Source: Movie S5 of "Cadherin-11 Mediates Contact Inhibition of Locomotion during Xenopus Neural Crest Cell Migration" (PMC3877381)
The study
The authors take cranial neural crest (CNC) tissue from Xenopus laevis embryos and test what the cell-cell adhesion molecule cadherin-11 (Xcad-11) and Wnt/PCP signalling do in CNC migration and in the response of CNC cells to contact with each other.

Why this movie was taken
It is the untreated reference for an explant confrontation assay, in which two pieces of CNC tissue are cultured next to each other in vitro. Both explants here are wildtype. One is labelled with the membrane marker GAP43-GFP (green), the other with the membrane marker GAP43-mcherry (red); yellow marks area where green and red overlap. The colours look flat, as if thresholded for area measurement, so brightness within an explant is probably not informative. Single panel, spinning disc confocal, 10x air objective, one image every 3 min; the printed clock (h:min:s) runs from 0 to about 4 h 57 min. Scale bar 50 µm.

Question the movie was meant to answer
How do two wildtype CNC explants behave towards each other over several hours, and how does the area of overlap between them change, if at all?

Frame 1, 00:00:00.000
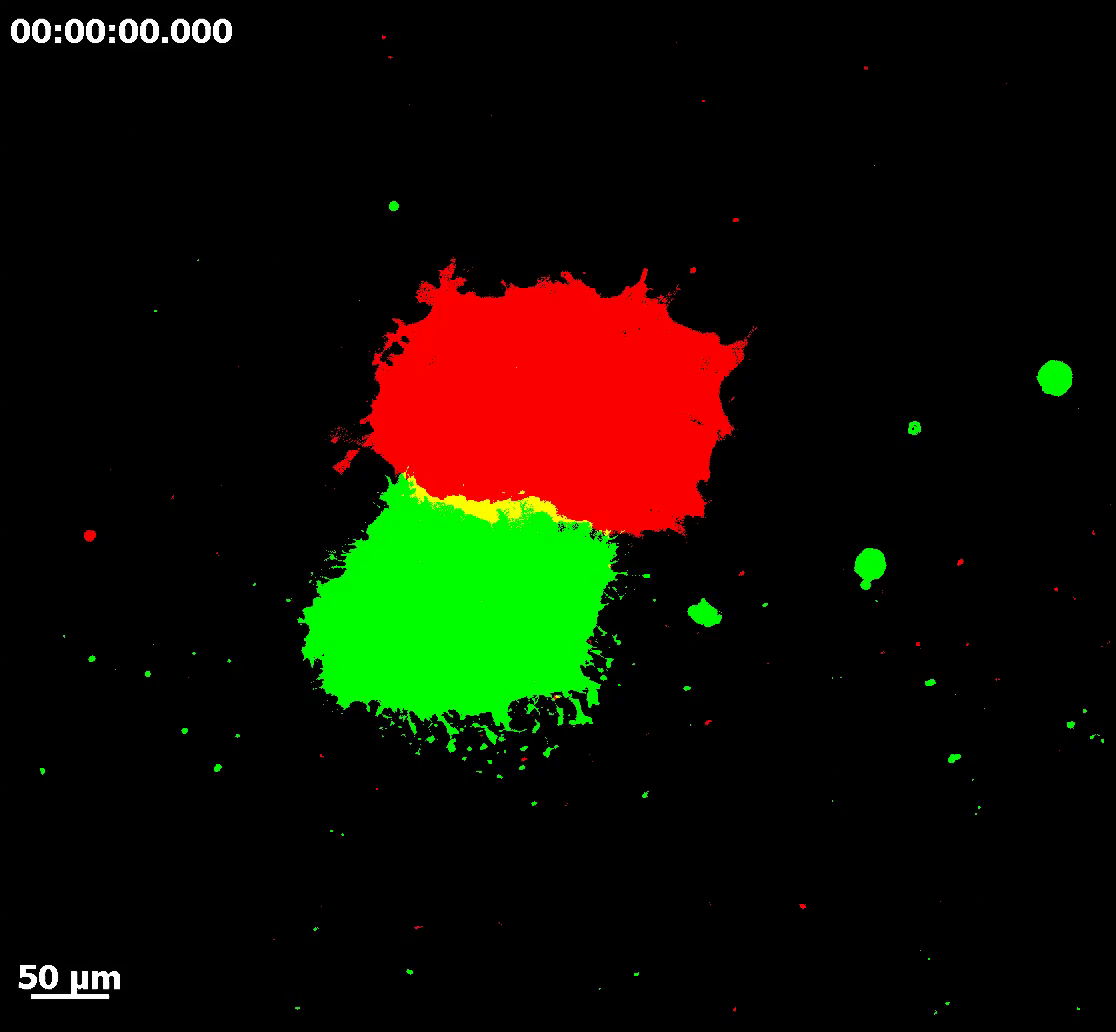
Cranial neural crest cells are a migratory population that leaves the dorsal neural tube border and travels in streams into the face and pharyngeal arches. They crawl on matrix, in culture usually fibronectin, using actin-driven lamellipodia and filopodia, while cadherins such as Xcad-11 hold neighbours in loose, transient contact. Other work shows that a contact between two crest cells can recruit Wnt/PCP signalling and activate RhoA, which collapses the protrusions there and turns the cells away: contact inhibition of locomotion. Mutual attraction can oppose that dispersal. This wildtype pairing tests whether two sheets stop at each other's border, separate or intermingle.

At time zero the two explants are already spread and touching. Both are still compact, with no clear stream of single cells leaving. Their membranes coincide only in a strip roughly 130 µm long and at most about 15 µm deep, less than a cell diameter, so the border cells probably overlap by protrusions rather than by invasion, though at 10x closely apposed membranes could also register as overlap. The free margins carry spiky extensions, broader in the GAP43-mcherry explant and finer and fragmented in the GAP43-GFP one, some of which may be retraction fibres. One frame cannot show whether contact has suppressed protrusion at the border.

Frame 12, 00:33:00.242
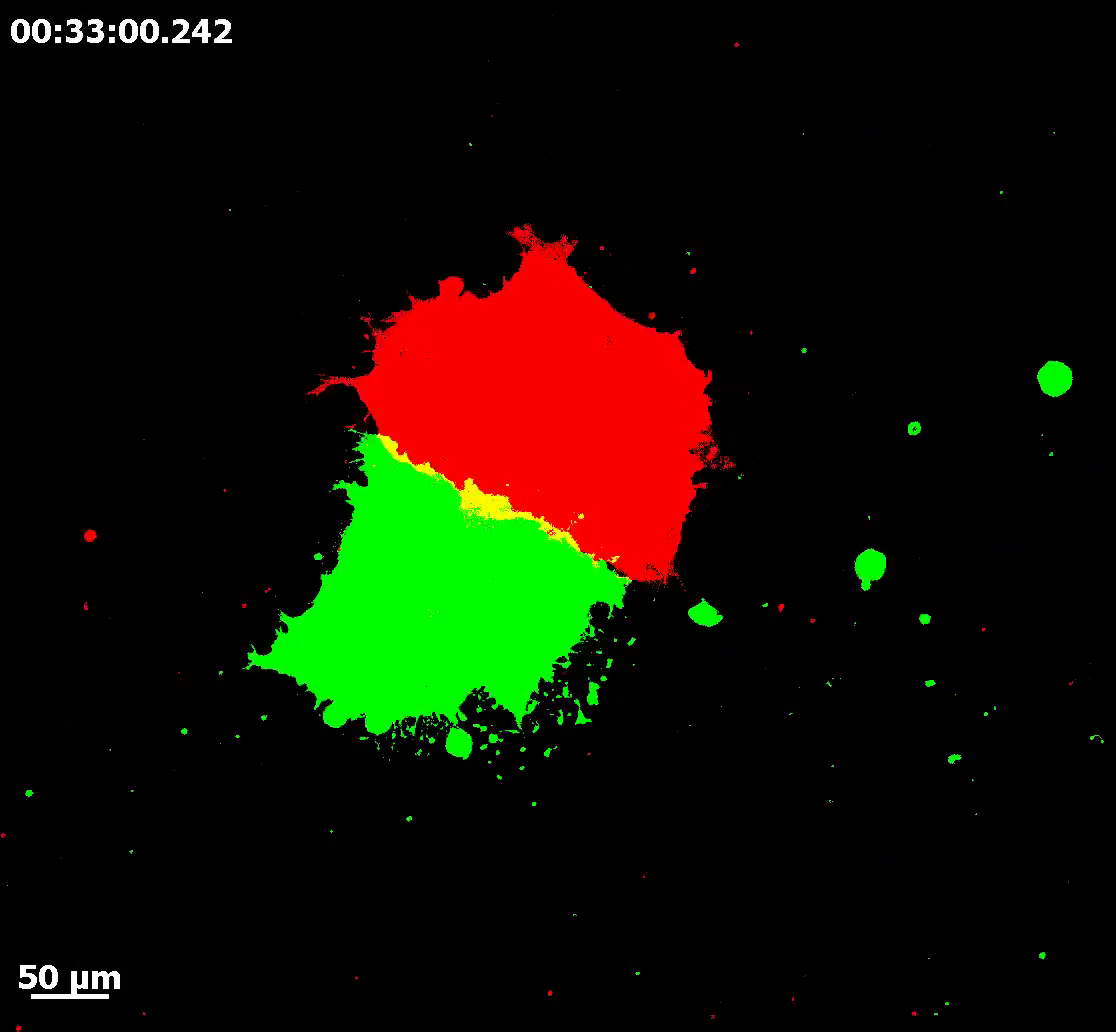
The two crest sheets stay attached and extend over or under each other briefly, while their free edges remodel quickly. Their shared border lengthens from about 140 to roughly 190 µm and tilts, because the GAP43-GFP explant advances at one end and the GAP43-mcherry explant at the other. Overlap does not simply follow the longer contact: its area rises by about two thirds between 0:09 and 0:21, with a mid-border patch about 20 µm deep, then falls most of the way back by 0:33. Border cells probably push protrusions across the contact and withdraw them within 10-20 min. That fits contact inhibition balanced by cadherin adhesion, though neither RhoA nor cadherin is reported here.

Long protrusions form away from the contact: each explant pushes out a point, about 30 µm for GAP43-mcherry and 35 µm for GAP43-GFP. Elsewhere the GAP43-GFP margin withdraws, and the membrane fragments outside it stay in place, supporting the earlier reading of retraction fibres or membrane left on the substrate. From about 18 min a rounded body, possibly a cell or large bleb, bulges from this margin and now looks separate from it. Directed separation is not yet evident.

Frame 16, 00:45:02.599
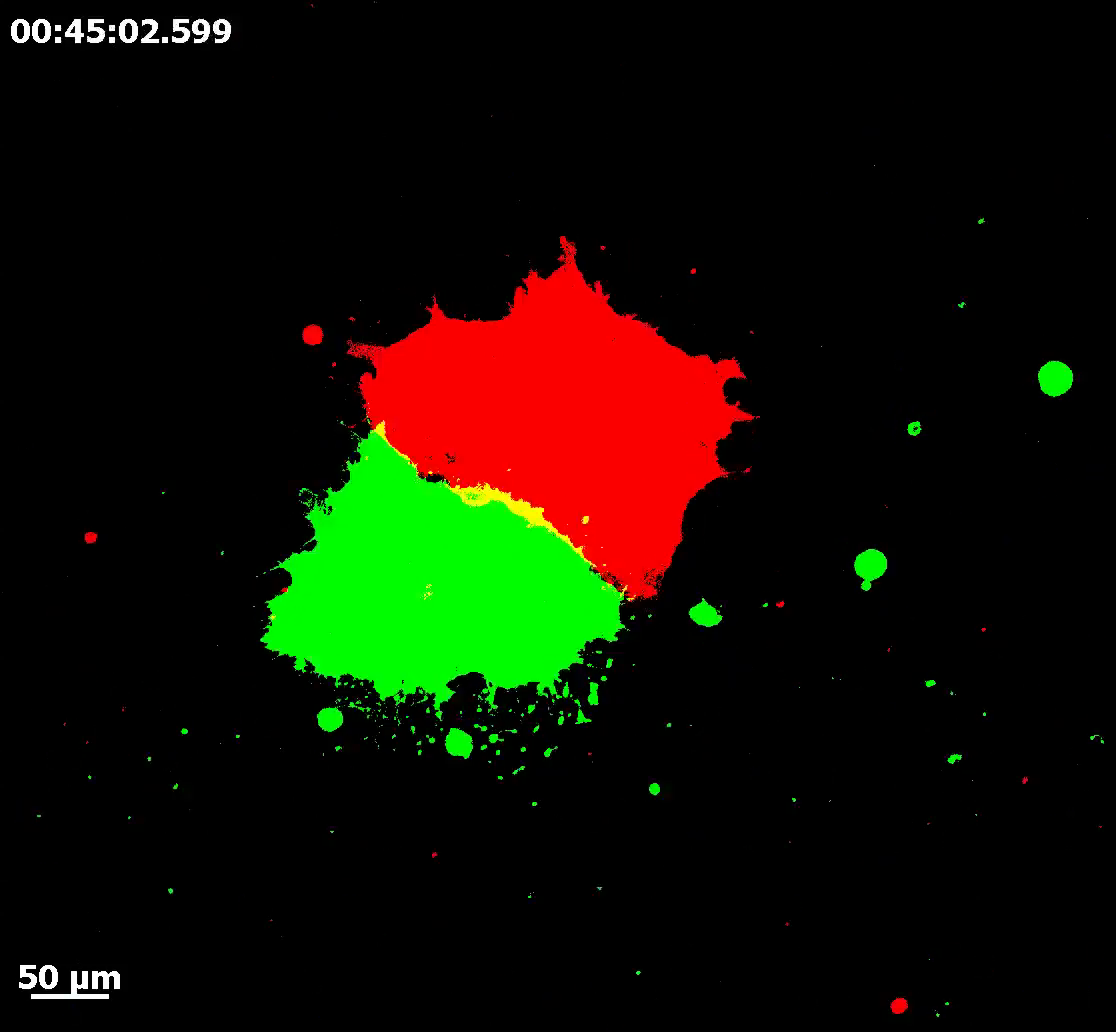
The two crest sheets hold a stable boundary, and the cells do their larger movements at free edges. The border stays near 190-200 µm long, but its thickest overlap patch flattens and the strip bows slightly toward the GAP43-mcherry side. Overlap area falls by about a quarter and is now slightly below its value at 0:00, so the first round of overlapping was fully reversible. A small gap opens within the border, so contact there has probably loosened locally. This fits border cells withdrawing overlapping protrusions while adhesion holds the rest, though thresholding could exaggerate thin gaps.

Away from contact, the GAP43-mcherry flank pushes out points some 20-30 µm, with scalloped edges between them that suggest tension between anchored protrusions, while its long opposite extension retracts. The GAP43-GFP sheet fills out both flanks as its rear margin withdraws about 20 µm, so it changes shape more than it leaves. A rounded body stays put as that margin recedes. Another pinches off the GAP43-mcherry edge and travels about 90 µm in 12 min, probably drifting passively rather than crawling.

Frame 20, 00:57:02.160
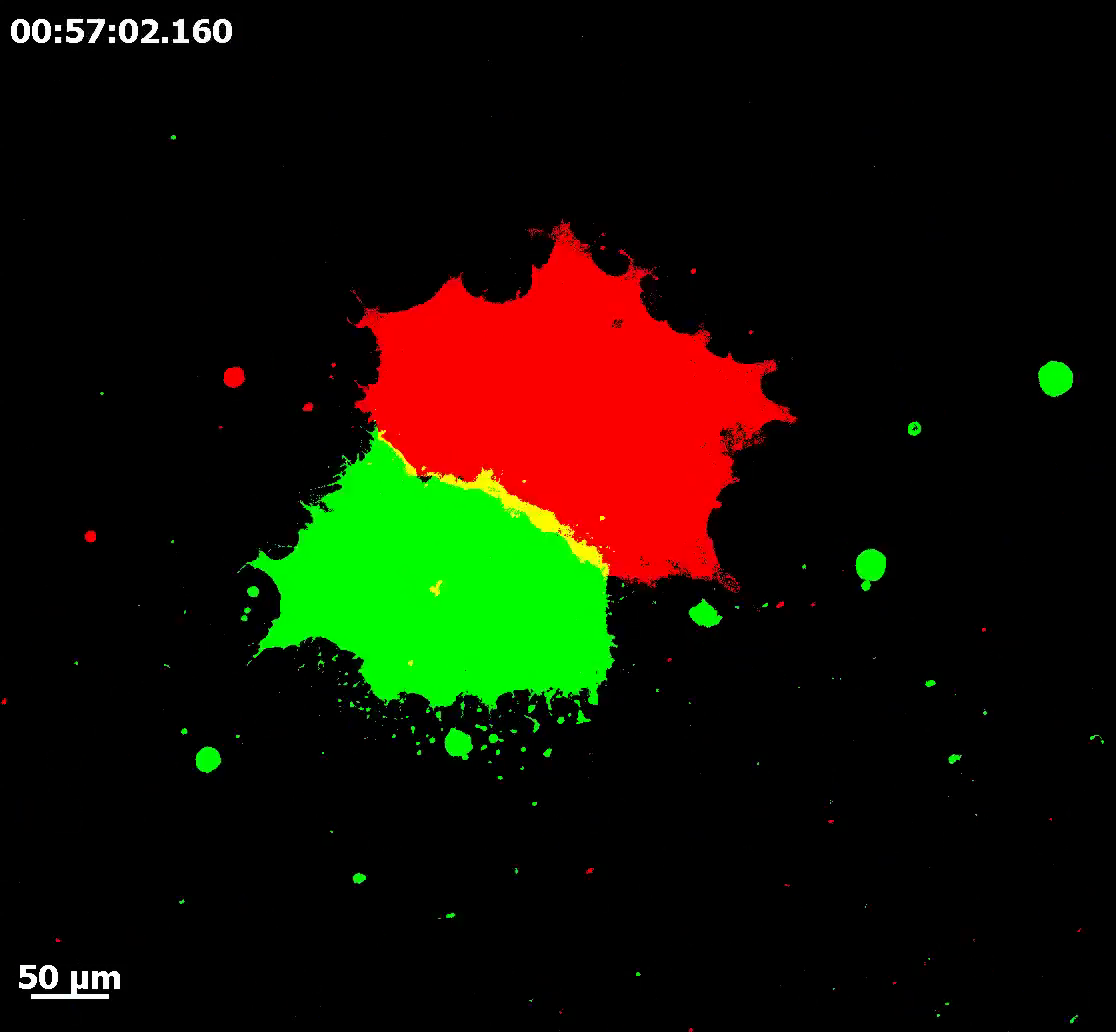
The two crest sheets keep their stable boundary but now spread faster into free space, mainly beside the contact rather than across it. The GAP43-mcherry footprint grows by about a sixth, the GAP43-GFP one by only about 5%. At one end of the border the GAP43-mcherry lobe widens about 50 µm away from its neighbour while the GAP43-GFP corner pulls back some 15-20 µm, so the contact shortens from nearly 200 to about 175 µm. Contact inhibition could redirect cells this way, but ordinary spreading on matrix would look similar. Overlap regains the area it had lost, thickening toward that end but still no deeper than about 15 µm. The gap noted earlier has shrunk to about a third without quite closing, so contact there remains slightly loose.

Free margins of both sheets now show deep scallops between anchored points, consistent with contractile edges pulling between adhesions. GAP43-GFP cells partly reoccupy ground littered with membrane fragments at the rear, so that withdrawal was not sustained. A nearby rounded body, stationary until about 51 min, then shifts some 80 µm, mostly within 3 min, probably detaching and drifting.

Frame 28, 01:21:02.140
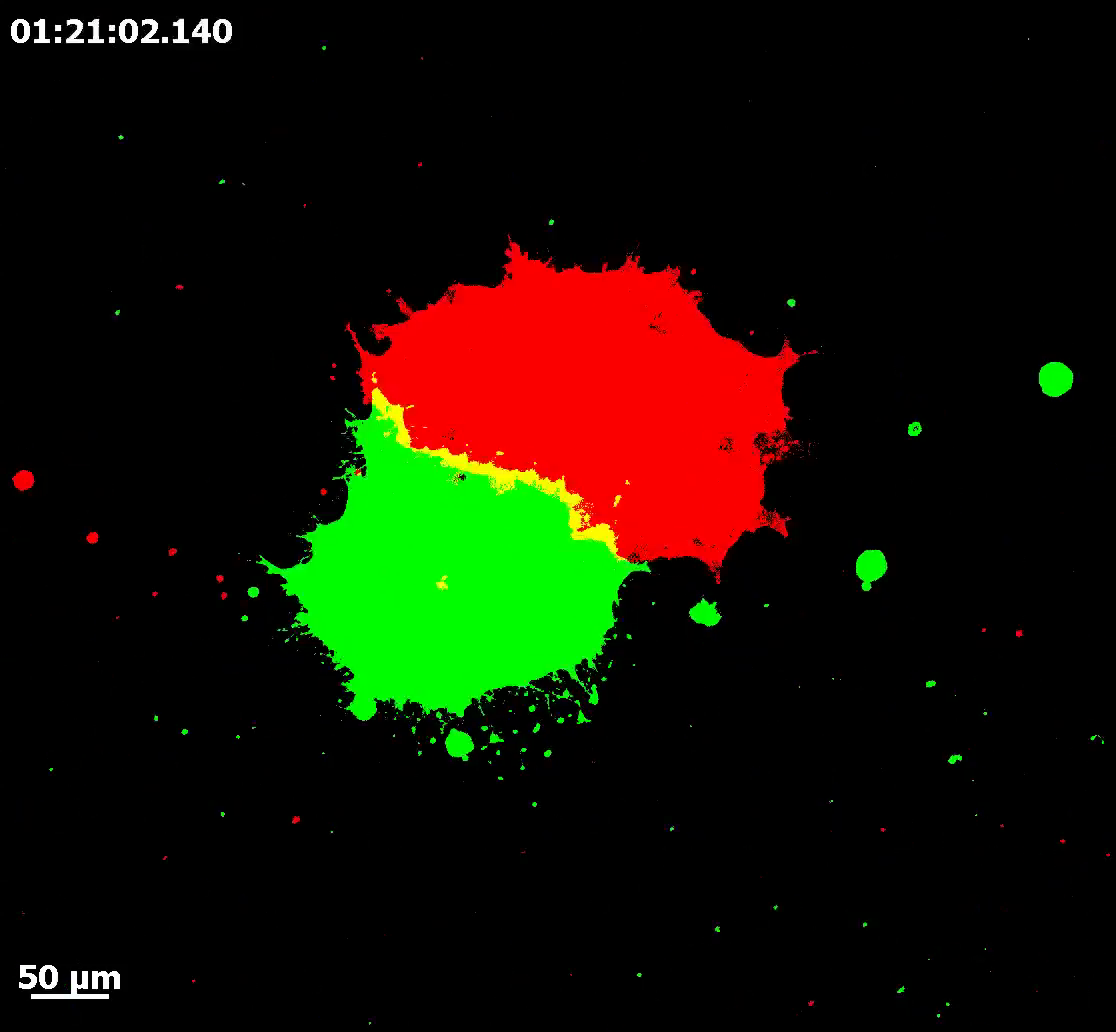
The two crest sheets keep contact and round up, while their shared border creeps roughly 10-25 µm toward the GAP43-mcherry side, so the earlier shortening of the contact was not the start of separation. The GAP43-GFP sheet gains most ground beside one end and near the middle, where the once-straight border becomes stepped, and contact now exceeds 200 µm. The small gap in the border reopens to its widest at 1:00, then breaks into pinholes over the next 15-20 min, so contact there loosens and reseals repeatedly.

Overlap area rises by more than half to a peak at 1:18, deepening to about 15-20 µm near the other end at 1:09-1:18, then drops slightly by 1:21. Border cells probably extend protrusions over or under their neighbours and withdraw some of them within minutes, as contact inhibition would allow, without sustained invasion.

Both footprints are largest near 1:09-1:12. Free edges then flatten: the GAP43-mcherry outer points shorten while a deep scallop beside the contact fills by about 30 µm. That suggests anchors releasing and lamellipodia filling between them. The GAP43-GFP rear withdraws again on one side, leaving attached strands and fragments, which strengthens the retraction-fibre reading.

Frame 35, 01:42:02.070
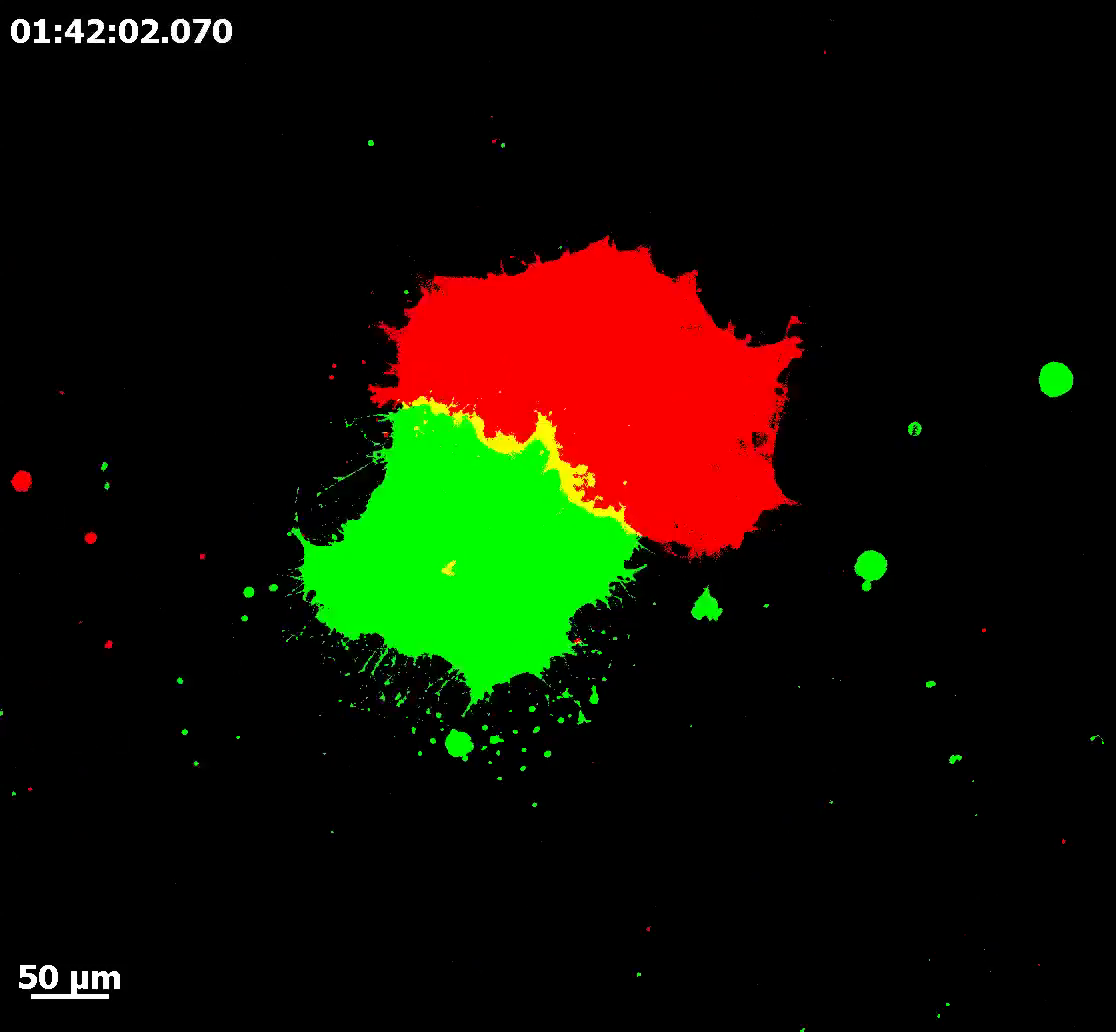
The GAP43-GFP sheet now shifts toward its neighbour instead of turning away, while both sheets contract. Its rear retracts as the border advances about 20-40 µm into former GAP43-mcherry ground, furthest at a narrow mid-border wedge, and each footprint shrinks by about a tenth, so part of the shift is rear retraction without matching spread. The GAP43-mcherry cells give way, and overlap ends slightly smaller than at 1:21, a strip mostly under 15-20 µm deep, so this is displacement rather than mixing. Adhesive pulling across the contact or rear contraction could drive it. So could mutual attraction, which in other work draws separate crest explants toward each other [PMC3272547]. Contact inhibition may still limit overlap but is not separating the sheets.

Part of the rear snaps back about 30 µm between 1:39 and 1:42, leaving radial strands, strong support for retraction fibres and for sudden release of adhesions under tension. Both sheets also draw in beside one end of the contact.

At the opposite end, a GAP43-mcherry protrusion touches an isolated GAP43-GFP body at 1:27-1:30 and withdraws by 1:36, leaving the body pointed toward the sheet. Brief adhesion and pulling probably explain this, though collapse on contact is also possible.

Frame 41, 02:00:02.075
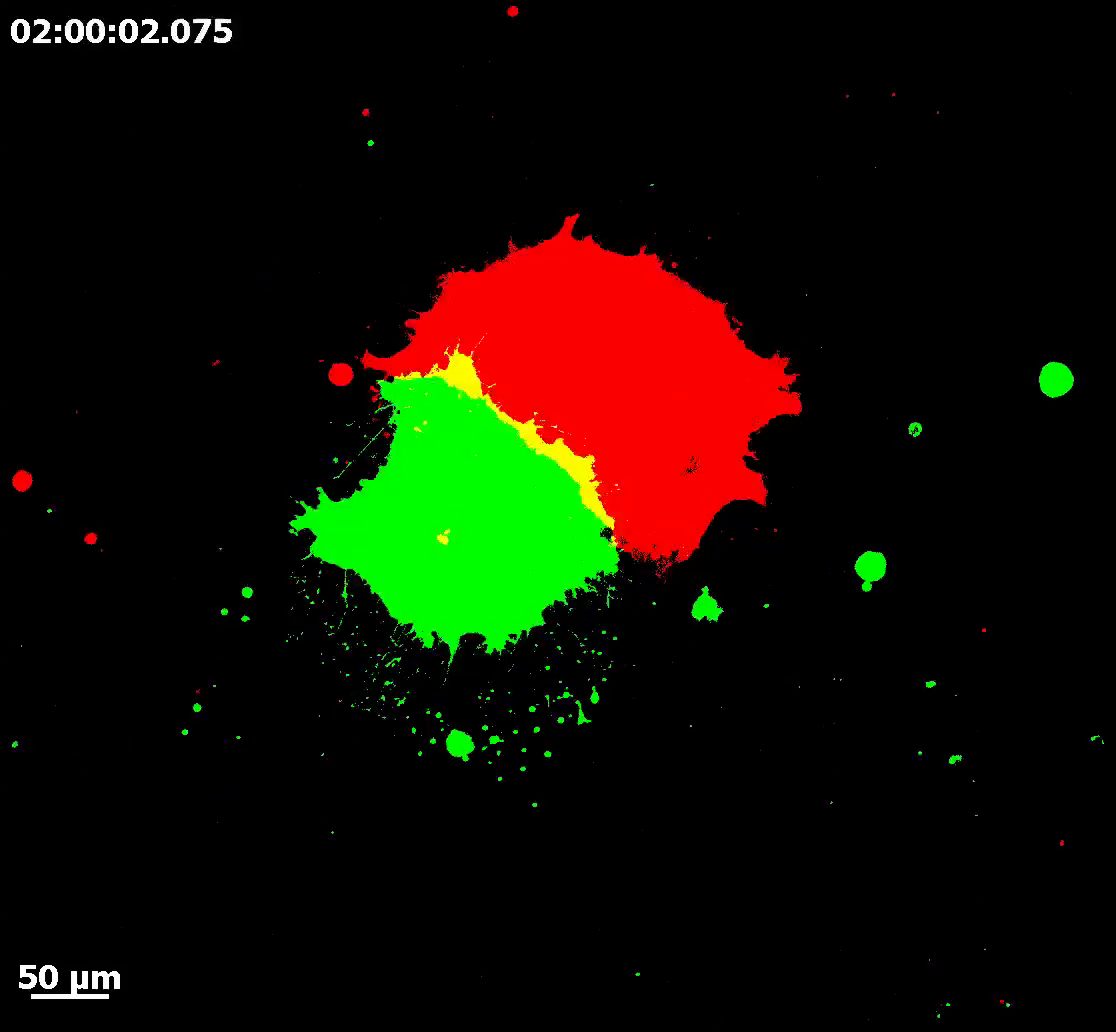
The GAP43-GFP sheet keeps moving toward its neighbour but also contracts, losing another tenth of its footprint. A small double-labelled patch riding in its interior moves about 20 µm that way at roughly 1 µm/min, and the rear follows by about 30 µm, leaving fresh radial strands and fragments. The rear therefore gains on the interior, and the sheet shortens as it travels. This slow retraction, unlike the earlier snap, suggests continuous adhesion turnover. The GAP43-mcherry sheet's far edge hardly shifts while its footprint falls by about 7%, so that sheet probably narrows or thickens instead of migrating away.

The border cells smooth their jagged contact. The mid-border wedge is gone by 1:48, and much of the border straightens, as tension along an adhesive interface would produce. Overlap broadens to about 20 µm, its area peaking near 1:54 about a third above its 1:42 value, then mostly thins by 2:00 except for one spiky wedge near one end, so most of these protrusive intrusions are withdrawn within minutes.

At the other end, a GAP43-mcherry filament reaches the isolated GAP43-GFP body at 1:45 and withdraws by 1:48. This repeat favours ongoing probing, but collapse on contact and ordinary retraction remain indistinguishable.

